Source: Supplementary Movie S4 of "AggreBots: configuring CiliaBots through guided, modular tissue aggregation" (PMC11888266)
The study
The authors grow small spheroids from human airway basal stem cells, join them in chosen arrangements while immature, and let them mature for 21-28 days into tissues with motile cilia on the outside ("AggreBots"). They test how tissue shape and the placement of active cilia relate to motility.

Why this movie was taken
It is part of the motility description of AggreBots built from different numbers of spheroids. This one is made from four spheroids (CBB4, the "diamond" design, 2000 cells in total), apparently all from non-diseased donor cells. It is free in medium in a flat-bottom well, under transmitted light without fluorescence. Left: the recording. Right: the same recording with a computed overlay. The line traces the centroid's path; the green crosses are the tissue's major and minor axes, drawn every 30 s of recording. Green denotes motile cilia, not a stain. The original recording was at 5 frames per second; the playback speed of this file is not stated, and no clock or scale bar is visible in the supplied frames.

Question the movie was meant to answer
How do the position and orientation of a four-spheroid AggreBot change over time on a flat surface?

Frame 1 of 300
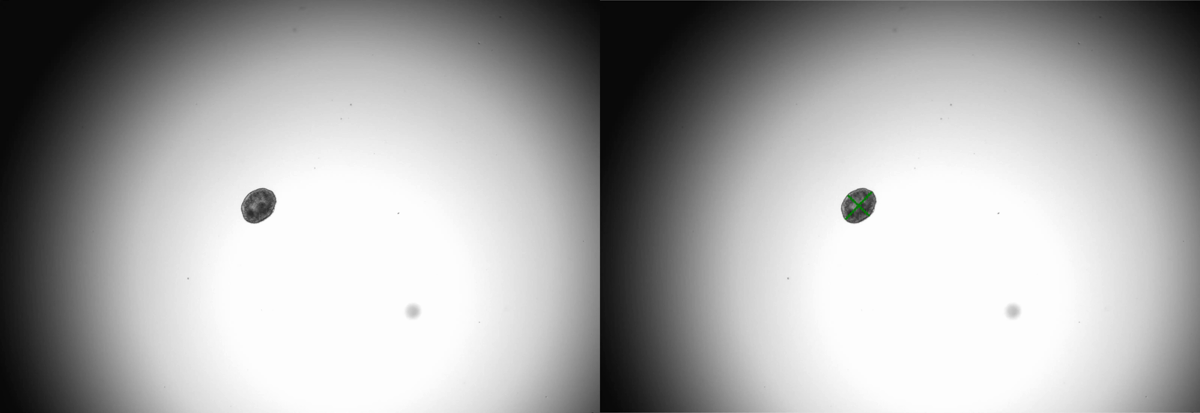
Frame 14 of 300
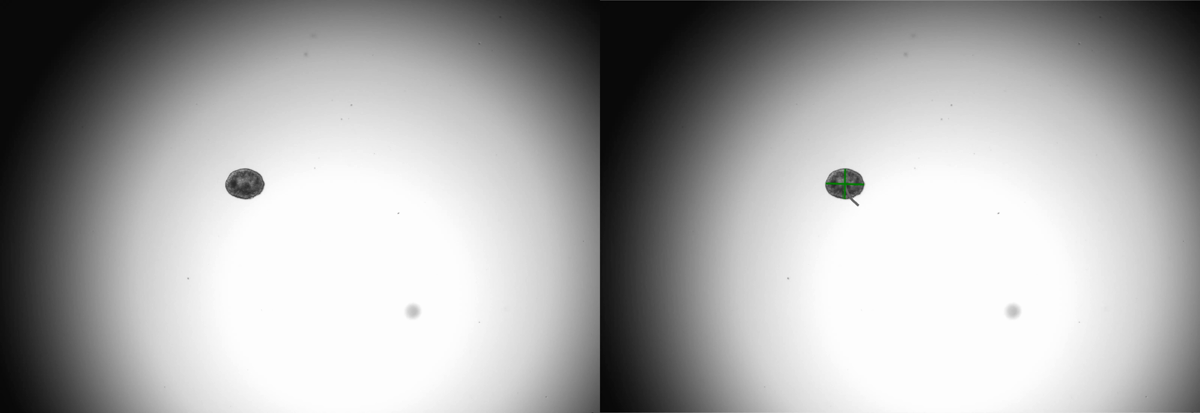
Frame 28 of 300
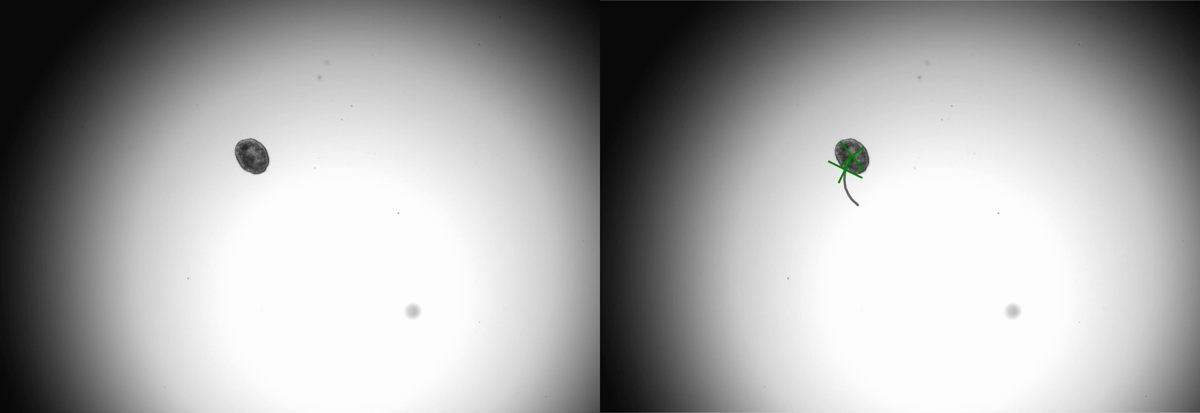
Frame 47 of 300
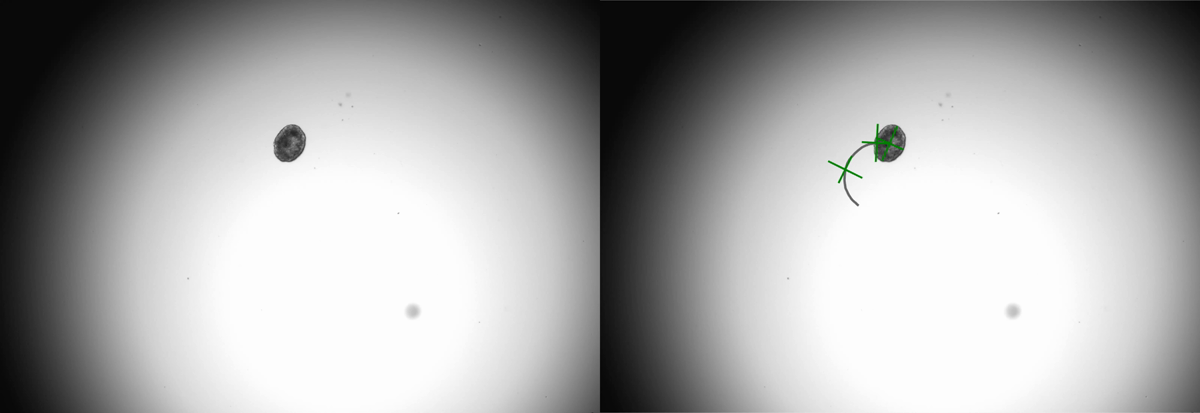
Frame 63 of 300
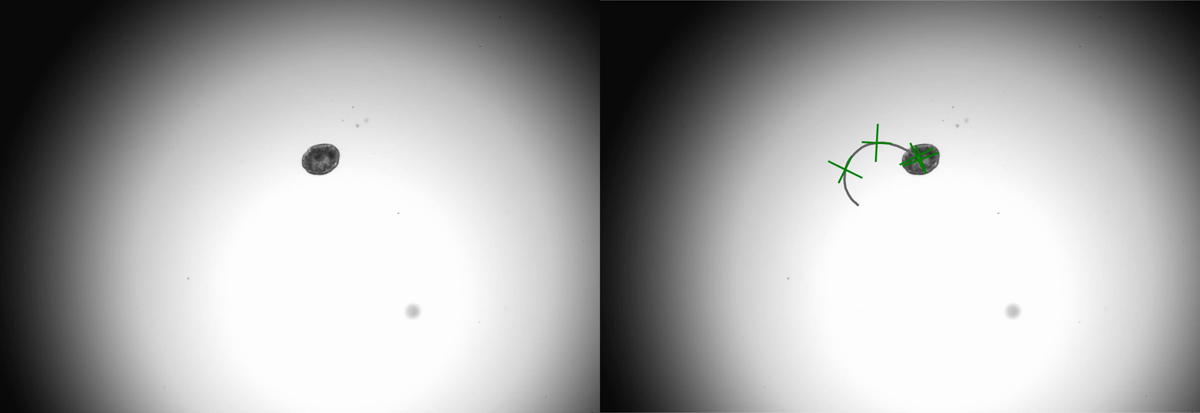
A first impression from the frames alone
The per-turn shift settles into a nearly fixed step after the first half-lap. Seen in the sheets: orientation-matched frame pairs (about 86/201, 112/230, 137/257, 154/274 and 163/282) show the tissue shifted by nearly the same distance, about half a body length, in nearly the same direction. The first half-lap differs. Pairs such as 1/110 and 14/123 show a step of about 0.65 length, pointing some 50-60° away from the later one. Most of lap 3 is therefore close to a translated copy of lap 2, and the average shift in the notes mixes two regimes. Inference: a steady lab-frame influence acts from roughly frame 70 onward, and random ciliary variation alone would not repeat so closely. The early difference could be settling after the tissue was placed, a decaying current, or a change in floor contact. These are visual estimates from contact sheets.

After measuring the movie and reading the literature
Looping tissue drifts steadily for about one lap
In one recording, a cilia-driven clump of human airway tissue swims in circles whose centre, after an early phase, shifts by about the same half-body step in the same direction for a little under one lap; what causes this was not tested.

The cause of this drift was not tested and cannot be from these files: no flow at tissue height, no floor tilt, no turned plate, no longer recording. What follows separates what is seen from what is inferred.

Seen: the four-spheroid tissue swims clockwise in loops whose centre moves. The first reader proposed from still frames that after an early phase lap 3 nearly copies lap 2. Tracking of all 300 frames, with image texture proving full-turn matches in 7 of 7 pairs, bears out the numbers: two early pairs shift 0.66-0.68 body lengths at about -10 deg, five later ones 0.51-0.58 at 46-52 deg.

The continuous curve limits this. Direction turns gradually between frames 17 and 65, holds within 39-54 deg until about 163, then swings below 35 deg. The fixed step spans less than one turn: one lap compared with one other. The peak during the transition pairs with a slowing at frames 157-168, so the early difference is partly a lap-2 event.

Inferred: a weak influence fixed to the dish. Trends in the tissue's own speed and turning predict almost no step, and scrambled fluctuations match the constancy in at most 0.3% of trials. Against it: under the phase test this holds in 2 of 5 tissues; the mean step is not unusual (p 0.177) and whole-curve constancy is borderline (p 0.053); fitted lab drift is not constant after frame 70. I put it at about 50%, for this tissue only.

The movie also holds flow tracers. Three of three drifting debris specks stream toward the lower right, two at about swimming speed, slowing one by one as sinking particles would; specks near the floor creep the same way without slowing. No decay is visible around frame 65. The extra early velocity points broadly along the stream but its components are only 1.5-2.2 standard errors. The late drift runs roughly across the stream, so simple carriage is unlikely.

Other movies are split: 2 of 4 testable ones (S15, S2) show a different start and then a near-constant stretch; CBB3 and the other healthy four-spheroid tissue do not, the latter swinging by almost 100 deg.

The paper names the "loop-de-loop" and plots what appears to be this track in Fig. 3C; I found no lap-to-lap analysis. Drift of a circling swimmer under weak bias is expected physics. The modest lesson: in this movie background flow reached swimming speed and would be worth measuring before path shape is credited to tissue design.

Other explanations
Not mutually exclusive.

1. Purely intrinsic variation in speed and turning (about 35%). FOR: turning slows from about 3.4 to 2.5-2.7 deg/frame and loop radius grows from about 33 to 46 px; phase-random internal noise suffices in 3 of 5 tissues. AGAINST: 0 of 600 phase surrogates in the main movie.

2. Decaying current causing the early difference (about 15%). FOR: extra lab velocity before frame 65 is (0.141 +/- 0.065, -0.087 +/- 0.058) px/frame at -32 deg, roughly along the debris stream at about -55. AGAINST: components are only 2.2 and 1.5 s.e.; with exponential decays all are at or below about 1.5 s.e.. No decay is seen when needed: two specks still move at 1.5 and 1.9 px/frame at frames 61-90, a third keeps 0.9-1.1 until 210, and specks near the floor do not slow. Specks slow one by one, as sinking particles would (inferred; depth not measured).

3. Late drift is simple carriage by the current (under 10%). AGAINST: drift is at 39 to 54 deg, roughly across the debris at -55. A tilt or shear response is untested.

4. Floor-contact or stick-slip jog (contributes, about 50%). The slowing at 157-168 is measured and is the partner of the 0.81 L peak, so part of the "early" difference belongs to lap 2. Floor contact itself is not seen.

5. Tracking or camera artefact (under 3%): area, registration and static dust speak against it.

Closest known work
Nearest opened: PMC11888266 (source), which reports progressing loops and draws this path. Left as new: only the lap-by-lap step vector and the debris measurement for this movie.
PMC12467051 (opened, keyword passages): published version, same plus linear tendency.
PMC10811512 Anthrobots (opened, passages): airway biobots show persistent circling (92.1% of circular periods stay circular); 30 s windows, no drift of circle centres in the passages read.
PMC12376695 Anthrobot life cycle (opened, passages): trajectory metrics only.
PMC6668461 and PMC4031982 (listed in searches, not opened; leads only): near-surface rheotaxis of bacteria and sperm.
Drift of a circle swimmer under a constant bias is established knowledge; checks returned no direct paper.

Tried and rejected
The first registration-based angle track for CBB3 slipped (3.82 turns) and made its drift seem to rotate. Redone with multi-frame matching (4.13 turns by body, 4.10 by path heading) the false rotation vanished. The S14 surrogate test failed in a check and was rerun with a shorter window. Speed dips at the first and last frames in a check come from smoothing at the edges. Near-floor specks are few and located to whole pixels in the main movie, so their speeds (about 0.05 px/frame) are approximate. Time per frame was not established, so speeds stay in px/frame. In CBB2 S2 debris moves in differing directions, so a uniform current is not general.

